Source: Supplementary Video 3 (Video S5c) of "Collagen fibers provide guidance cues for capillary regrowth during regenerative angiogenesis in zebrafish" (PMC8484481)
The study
The authors examine what collagen fibres do in new vessel formation, mainly in regenerating zebrafish tail fins and in embryos, and also test human endothelial cells in culture on different collagen substrates.

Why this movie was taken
It belongs to a set of three scratch-wound assays, on wells coated with collagen I, coated with collagen IV, or not coated. This one is most likely the non-coated well. Human umbilical vein endothelial cells (HUVEC) were plated at 35,000 per well in a 96-well plate, grown overnight, scratched with a wound-making tool, washed and given fresh medium. No fluorescent marker is described for this assay; the images are greyscale transmitted light. There is a single panel. The live-cell imager scanned the plate every hour; the printed clock runs from 0 h to 1 day. Scale not stated.

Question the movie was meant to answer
How do endothelial cells behave around and within a scratch when no collagen coating is provided, and how does the gap change over time?

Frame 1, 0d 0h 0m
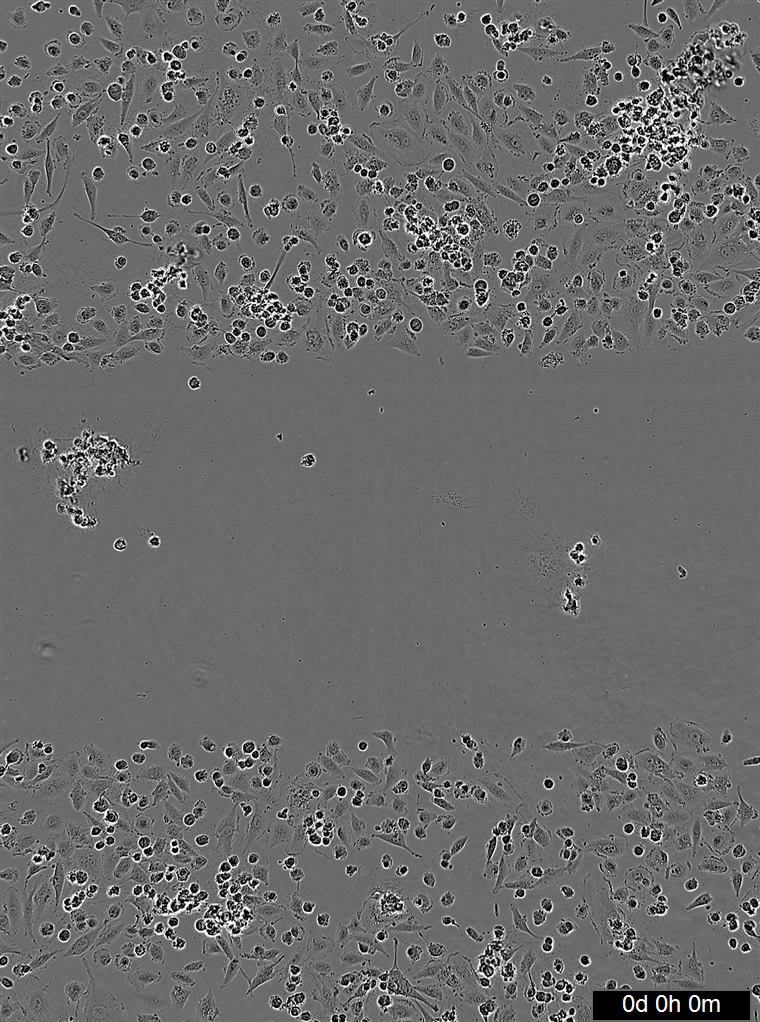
Human umbilical vein endothelial cells normally line a vessel as a flat sheet, held to each other by VE-cadherin junctions and to the matrix beneath by integrins. When a scratch removes neighbours, edge cells in other endothelial cultures lose contact on one side, push actin-driven lamellipodia into the space, and pull on new adhesions, with followers behind them. This well most likely has no collagen coating, so the cells must grip whatever serum proteins have adsorbed to the plastic and matrix they secrete themselves. The experiment asks whether that is enough to move into the gap.

At time zero the two banks are not a closed monolayer. Flat, spread cells and spindle cells with long thin processes lie apart with bare substrate between them, so many probably lack continuous junctions. Among them sit many rounded, highly refractile cells, single or in clumps. Single rounded cells are also common in the collagen-coated companion wells at this time, so handling and scratching probably explain many of them. The large clumps are different: they cover roughly nine times the area seen on collagen I, and collagen IV has none this large, as if these cells hold each other better than the plastic. The gap is nearly empty, holding a few round cells, one large clump nearer the upper bank and one small clump, probably left by the tool. Cells at both margins show no concerted advance yet, giving a clean baseline.

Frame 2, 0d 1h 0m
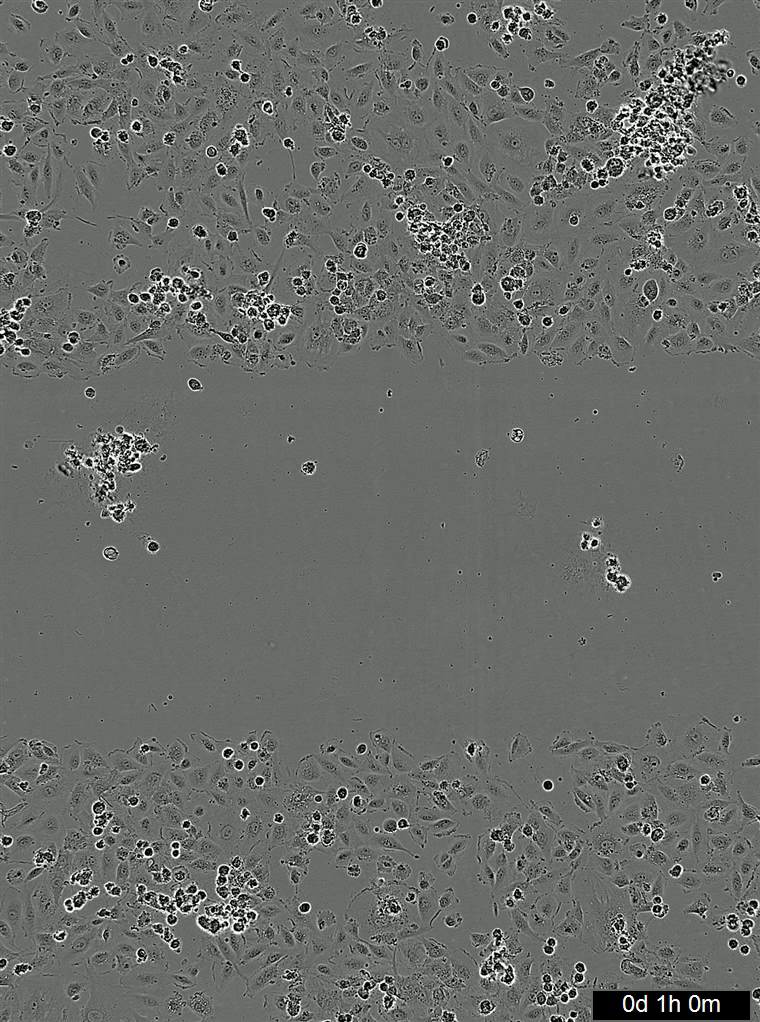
The cells are recovering their grip before they migrate. Within an hour many singly rounded cells in both banks have given way to flat, thin-edged cells with visible nuclei, and several spindle cells have broadened, filling bare substrate between neighbours. Rounded cells may also have washed off or detached, but the greater number of flat cells argues for respreading. Cells on both collagen coatings recover in the same way over this hour, so much of the initial rounding was probably reversible contraction caused by scratching, washing and cooling. Integrins re-engaging adsorbed or secreted matrix, with actin pushing the edge outward, would explain such fast spreading.

The large clumps remain refractile, so their cells have not spread. Edge cells have flattened and extend thin margins, but the banks have barely moved and the gap is about as wide as before. The clumps within it have shifted and a few round cells have appeared, probably loose cells that drifted in and settled rather than migrants.

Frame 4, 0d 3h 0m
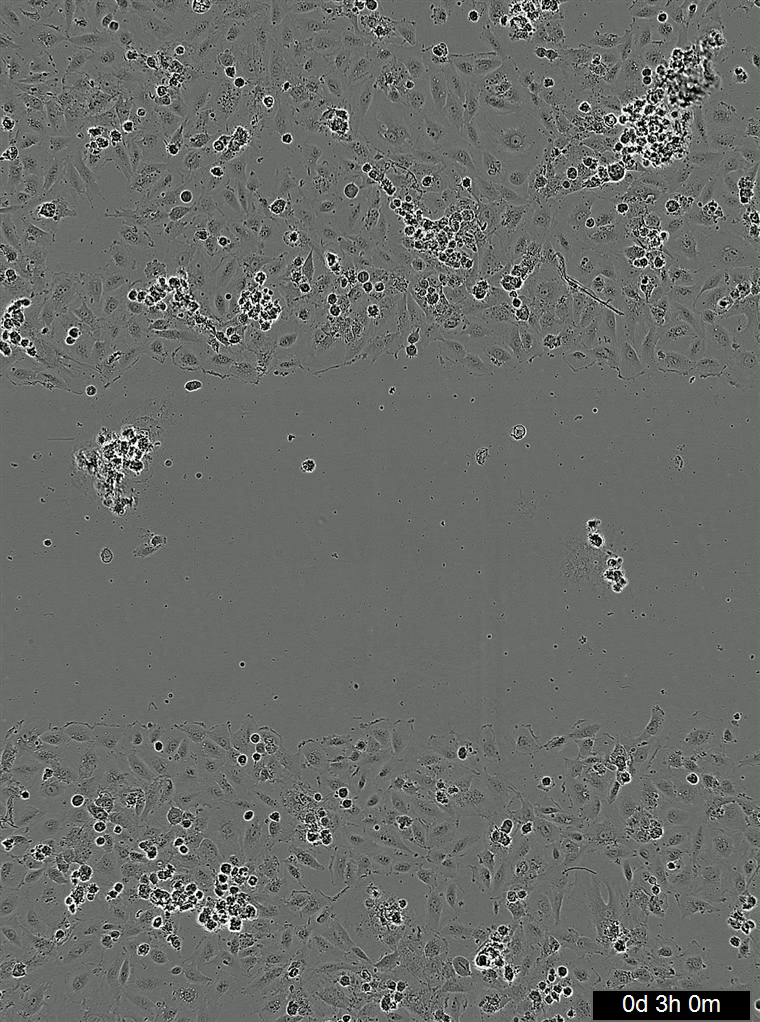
The edge cells have begun to push into the wound, mostly by spreading rather than travelling. Thin lamellae now form broad arcs along both margins and reach slightly into the gap on each side, while the nuclei behind them have moved less. This fits actin polymerisation driving the front outward before myosin contraction and new adhesions haul the cell body along. The advance is small and uneven, and most of the gap remains open.

Neighbouring edge cells now share stretches of nearly continuous margin, so they may be re-forming VE-cadherin contacts, though transmitted light cannot show junctions. Behind them, cells keep flattening over bare patches, which probably takes up some of the spreading that could otherwise go into the wound. The large clumps stay refractile and show no clear recovery.

In the gap, one round cell became a two-lobed body at 2 h, and one lobe is now a flat spindle while the other is still rounded. It may have divided, or two cells may have lain together. Either way, a cell can grip the scratched surface; most other round cells there remain unspread.

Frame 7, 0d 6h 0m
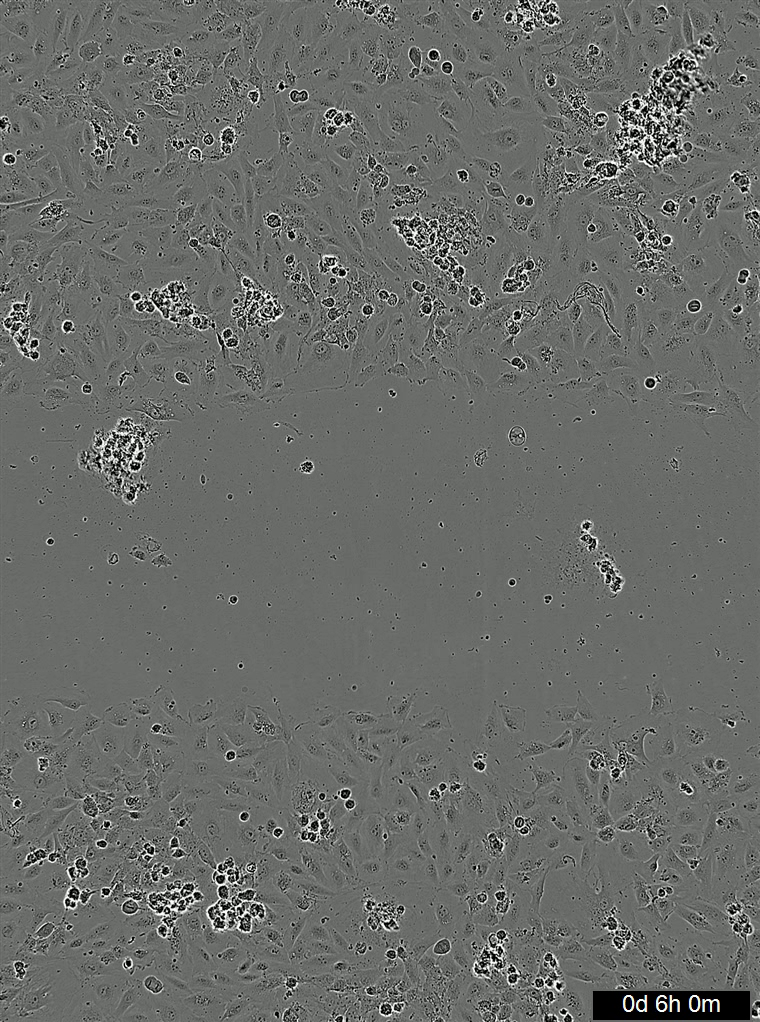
The cell bodies are now following their leading edges, so spreading has become slow migration. Nuclei lie closer to both wound margins than at 3 h, and the banks have taken up about a sixth of the gap. Myosin contraction pulling on new adhesions probably brings each body forward, showing that this surface supports traction. The front is loosening as it advances: the smooth shared arcs have partly broken into separate pointed or fan-shaped cells, especially on the lower margin, while some upper edge cells lie along the wound rather than pointing into it. Weak junctions or uneven adhesion could explain this; transmitted light cannot decide.

A vesicle-rich cell has spread from the upper side of the large clump in the gap: its nucleus came into view beside the clump at 4 h, and it now lies stretched between clump and bank. That clump therefore holds at least one cell able to spread, although most of it stays rounded, as do the large clumps in the banks.

One rounded cell in the upper bank has a dark central bar, which looks like a metaphase plate, so some rounding is probably mitotic. In the gap, one round cell has enlarged and developed internal compartments, perhaps swelling as it dies. Both members of the isolated pair are now flat but have hardly travelled.

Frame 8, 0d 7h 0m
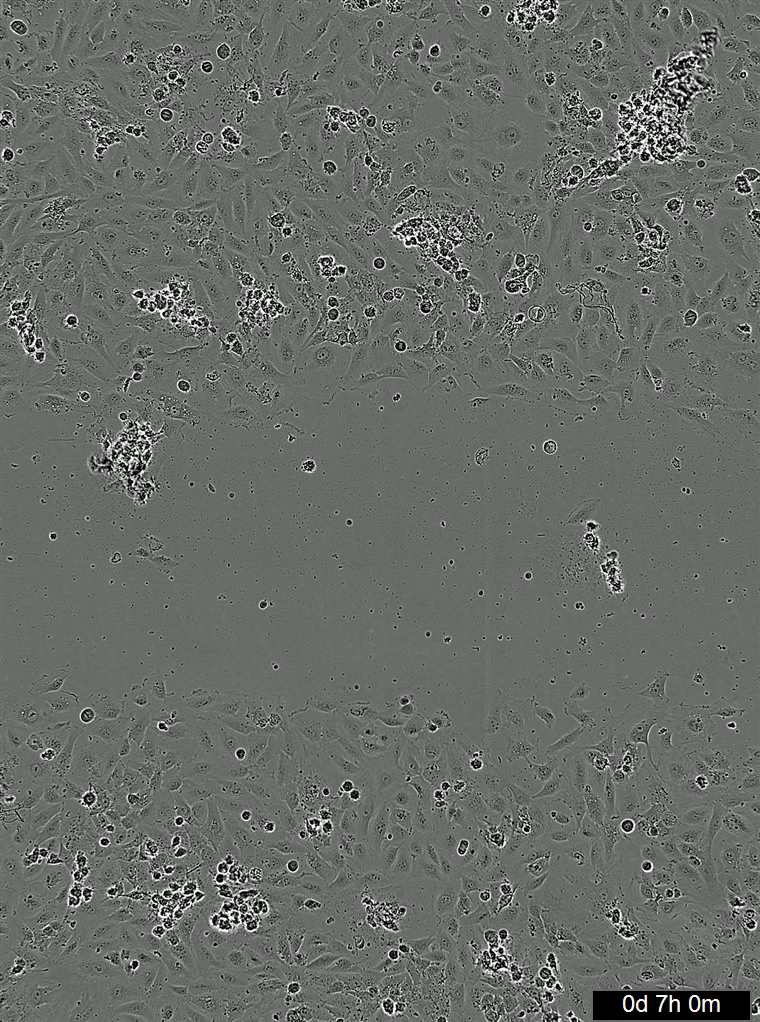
Migration has settled into a steady pace and about a quarter of the gap is now covered, but the front keeps coming apart. The long shared margin beneath the upper bank has broken into spindle and fan-shaped cells, one leaving a thin, curled protrusion, and several edge cells have slid or turned along the wound rather than into it. Below, pointed cells have edged into the gap with bare substrate around them. Individual cells seem to grip and pull while weak junctions fail to align them, though patchy adhesion would look similar.

Beside the small clump inside the gap, a flat spindle-shaped cell now lies where there was bare substrate an hour ago. It probably spread out of the clump, as no bank cell lies nearby, which means that clump held at least one viable cell.

The upper-bank cell with the plate-like bar is still rounded and still barred, consistent with mitosis in progress. Several other cells in both banks have newly rounded up singly; some may be entering mitosis, but loss of adhesion could explain others. The swollen round cell has shrunk and slid about two of its own diameters along the gap, so it is not firmly attached.

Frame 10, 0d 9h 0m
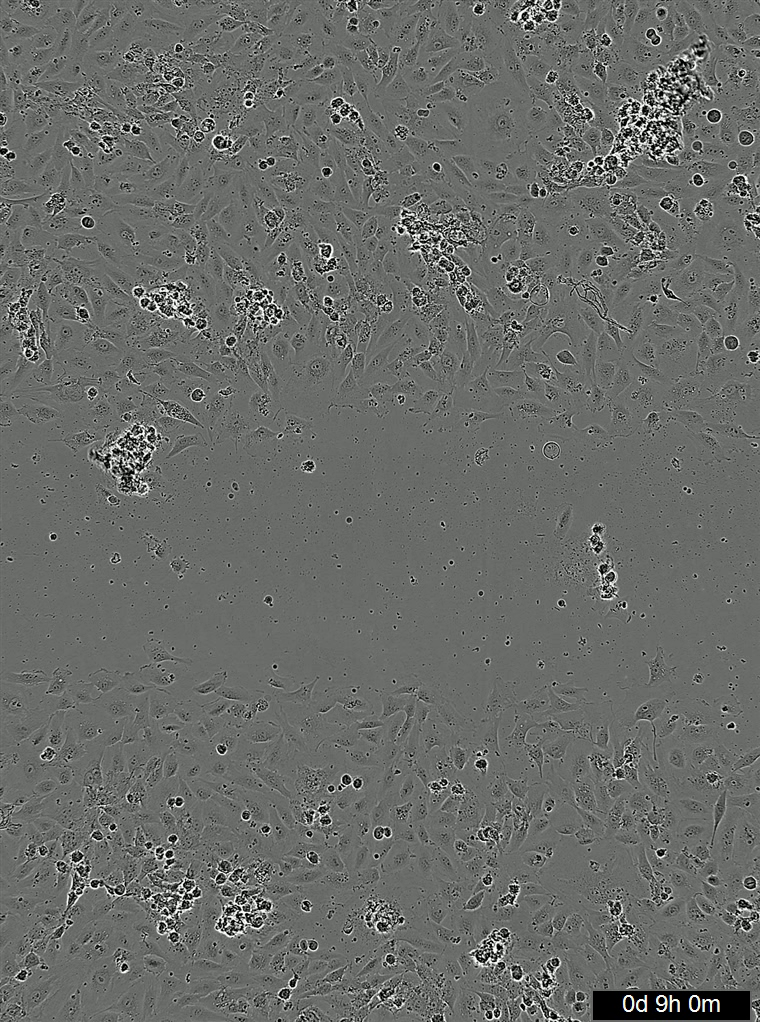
Migration goes on steadily, with both banks moving further into the gap in uneven steps, and about a third of it is now covered. Upper-bank cells have come level with the sides of the large clump and pass around it rather than lifting it, so the clump probably acts as an obstacle. It is also a source: flat cells have emerged against its flanks since 7 h, and a spindle now leaves its free lower tip, where no bank cell lies nearby. The vesicle-rich cell that spread from it earlier has narrowed into a spindle pointing obliquely into the wound, probably by retracting its sides through myosin contraction.

The spindle cell beside the small clump has turned and moved clear of it, which is true migration without bank neighbours, and another flat cell has spread from that clump's lower end. The isolated pair has drawn in, one member showing short spiky edges, so its grip has weakened for now.

Division is now clear. The barred cell in the upper bank has been replaced by flat cells, and just behind the lower margin a cell rounded with bar-like chromatin at 8 h and is two flat cells by 9 h. Another rounded cell behind the upper margin was already round when it lay in the gap at 0 h, so it is probably poorly attached rather than mitotic.

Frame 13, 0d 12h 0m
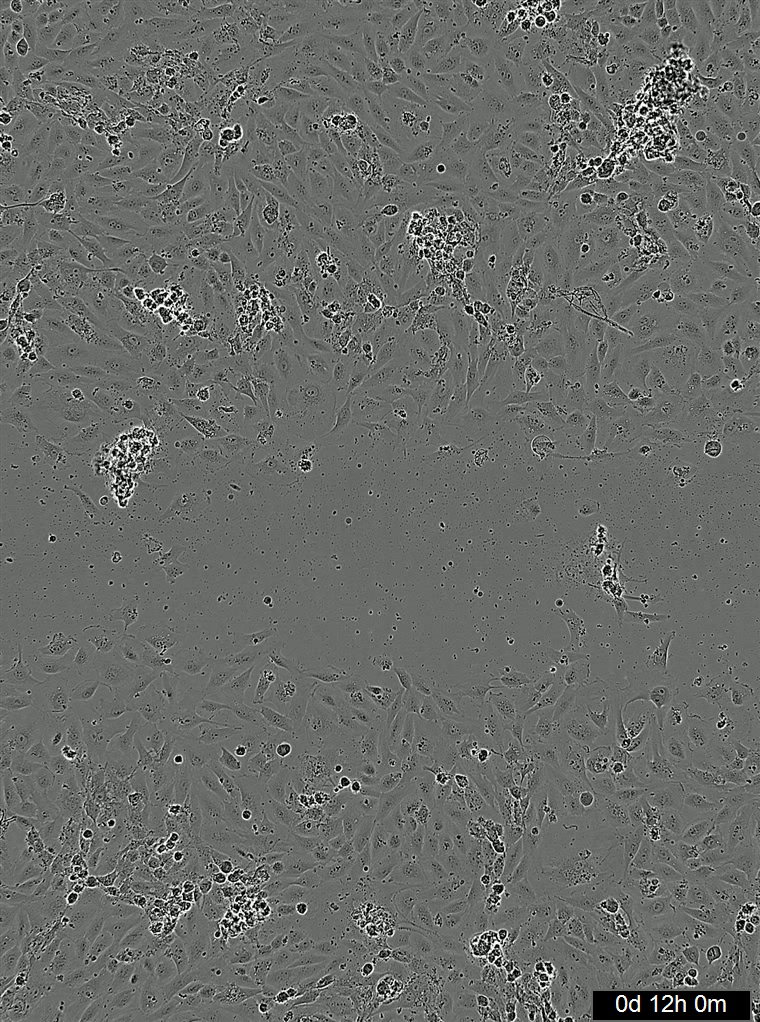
The front keeps migrating at a steady pace, and about half of the original gap is now covered. Both banks contribute; the upper one has advanced somewhat further since the scratch, helped by cells around the large clump, while pointed cells lead the lower one with bare substrate between them. At the upper margin, one cell has drawn out a long process along the wound edge, so cells there still lack a common direction.

The small clump within the gap is seeding it. Two flat cells lay beneath its lower end at 10 h, one of them later shifting toward the lower bank, and spindle cells now reach out from the clump. Its cells probably regained integrin grip and actin-driven spreading, adding local migrants to those from the banks. The spindle that left the tip of the large clump is also moving freely below it.

Near the small clump, the isolated spindle cell became a rounded doublet at 10 h, and two small flat cells replaced it by 11 h, so it most likely divided in the open gap. The isolated pair below the large clump has extended processes again, showing that loss of grip there was temporary.

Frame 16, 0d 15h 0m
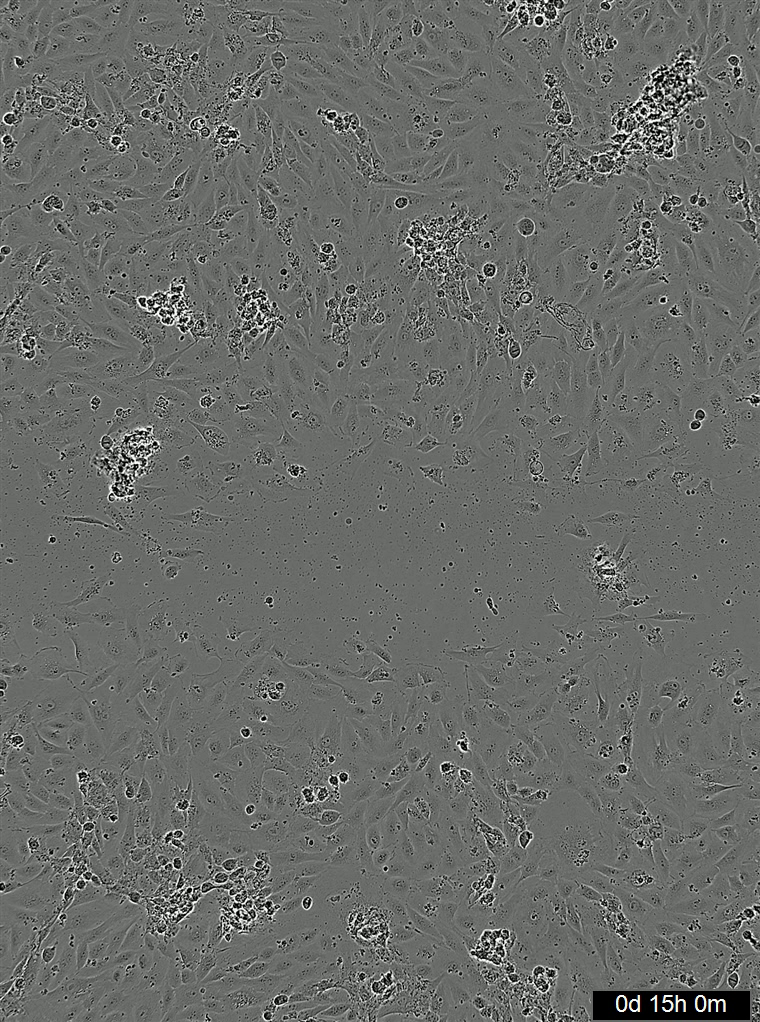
Both banks keep migrating at about the same pace, and a little over three fifths of the original gap is now covered. In the upper bank, flat cells behind the margin have moved up and filled in, while scattered leaders lie ahead of them. Followers in its middle and right part have begun to lengthen and line up toward the wound since about 13 h. Near the large clump, edge cells now reach just beyond its tip, but several are stretched along the wound, so polarity at the very edge is still poorly aligned with the gap. Protrusions there are short-lived: the long process along the upper edge was gone by 13 h, probably because weak adhesions released under myosin tension.

The small clump kept its string-like form until 14 h, then drew together into a compact body with radiating processes. Its neighbouring spindle cells now lie close to the lower front, so closure there may come from bank cells and clump-derived cells meeting.

Division continues in the upper bank, where one rounded cell has a clear plate-like bar and another has just become a tight doublet where there was a flat cell an hour before. This may help supply cells, though the front's gain looks mainly migratory.

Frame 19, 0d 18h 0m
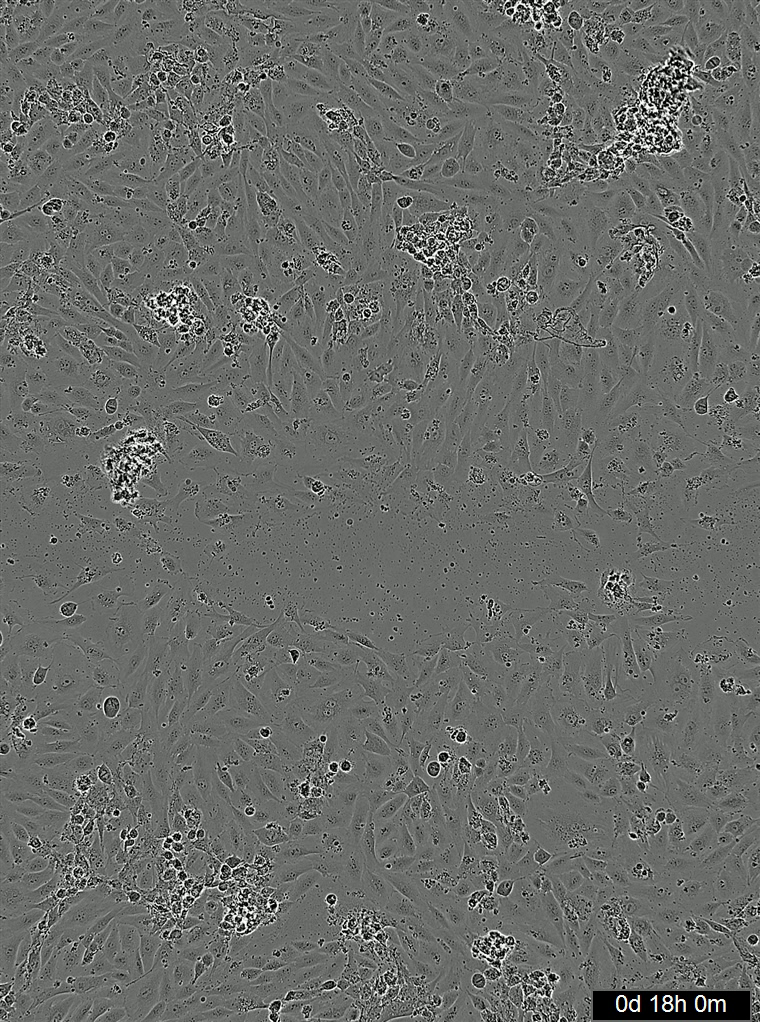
The upper bank is now migrating as streams of cells. Behind its margin, mainly between and below the large clumps, the alignment that was emerging at 15 h has strengthened: more cells have become spindles lying side by side, pointing into the wound. In other endothelial cultures, VE-cadherin junctions pass pulling forces from leader to follower cells (PMC8110786), and that could align them here; crowding or uneven adhesion could also do it. The streams are local, since cells farther along the upper bank and most of the lower bank have no comparable common direction. Several outermost cells still lie across the gap, so the order is behind the edge rather than at it. One edge cell spreads arms into the wound ahead of a long tail, suggesting slow release of rear adhesions.

Closure continues without acceleration, with nearly four fifths of the original gap covered. Beneath the large clump, scattered cells from both banks nearly meet. The small clump has drawn in its radiating processes and rounded up, and flat cells now flank it at the advancing lower front, so it is being incorporated there.

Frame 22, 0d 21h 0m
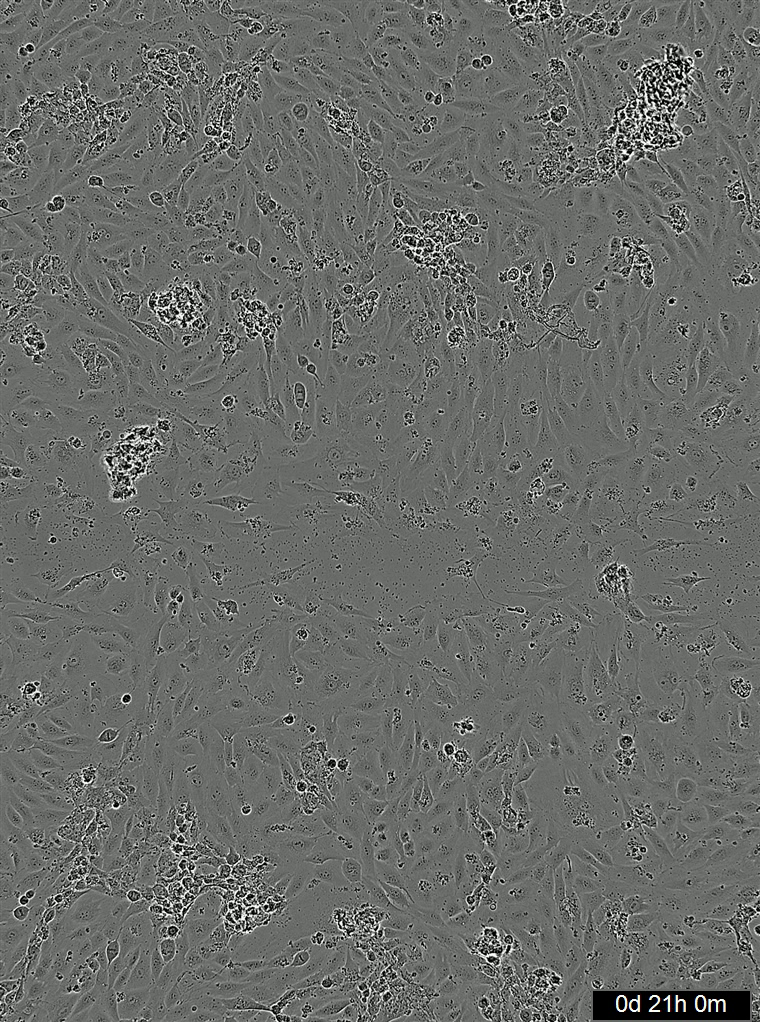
The two banks are now meeting at the sides of the wound, leaving open substrate mainly in the middle. Beneath the large clump and around the small clump, cells from both fronts lie within about a cell length of each other, with gaps between them, so this is interdigitation rather than a sealed sheet. About nine tenths of the original gap is now occupied, without an obvious burst of speed.

The upper bank keeps its aligned spindles, while many outermost cells are granular and stretched along the wound, and one near the small clump extends several long processes. Followers probably keep advancing while weak adhesion or stress leaves those leaders poorly polarised. The edge cell with spread arms had lost that form by 20 h, with rounded cells near its place, showing how briefly such shapes last.

Division continues behind the front: an upper-bank cell that was a flat spindle an hour ago is rounded with two separated bars, as in anaphase, and a rounded lower-bank cell has a single bar like a metaphase plate. The large clumps persist; neighbours pass around them.

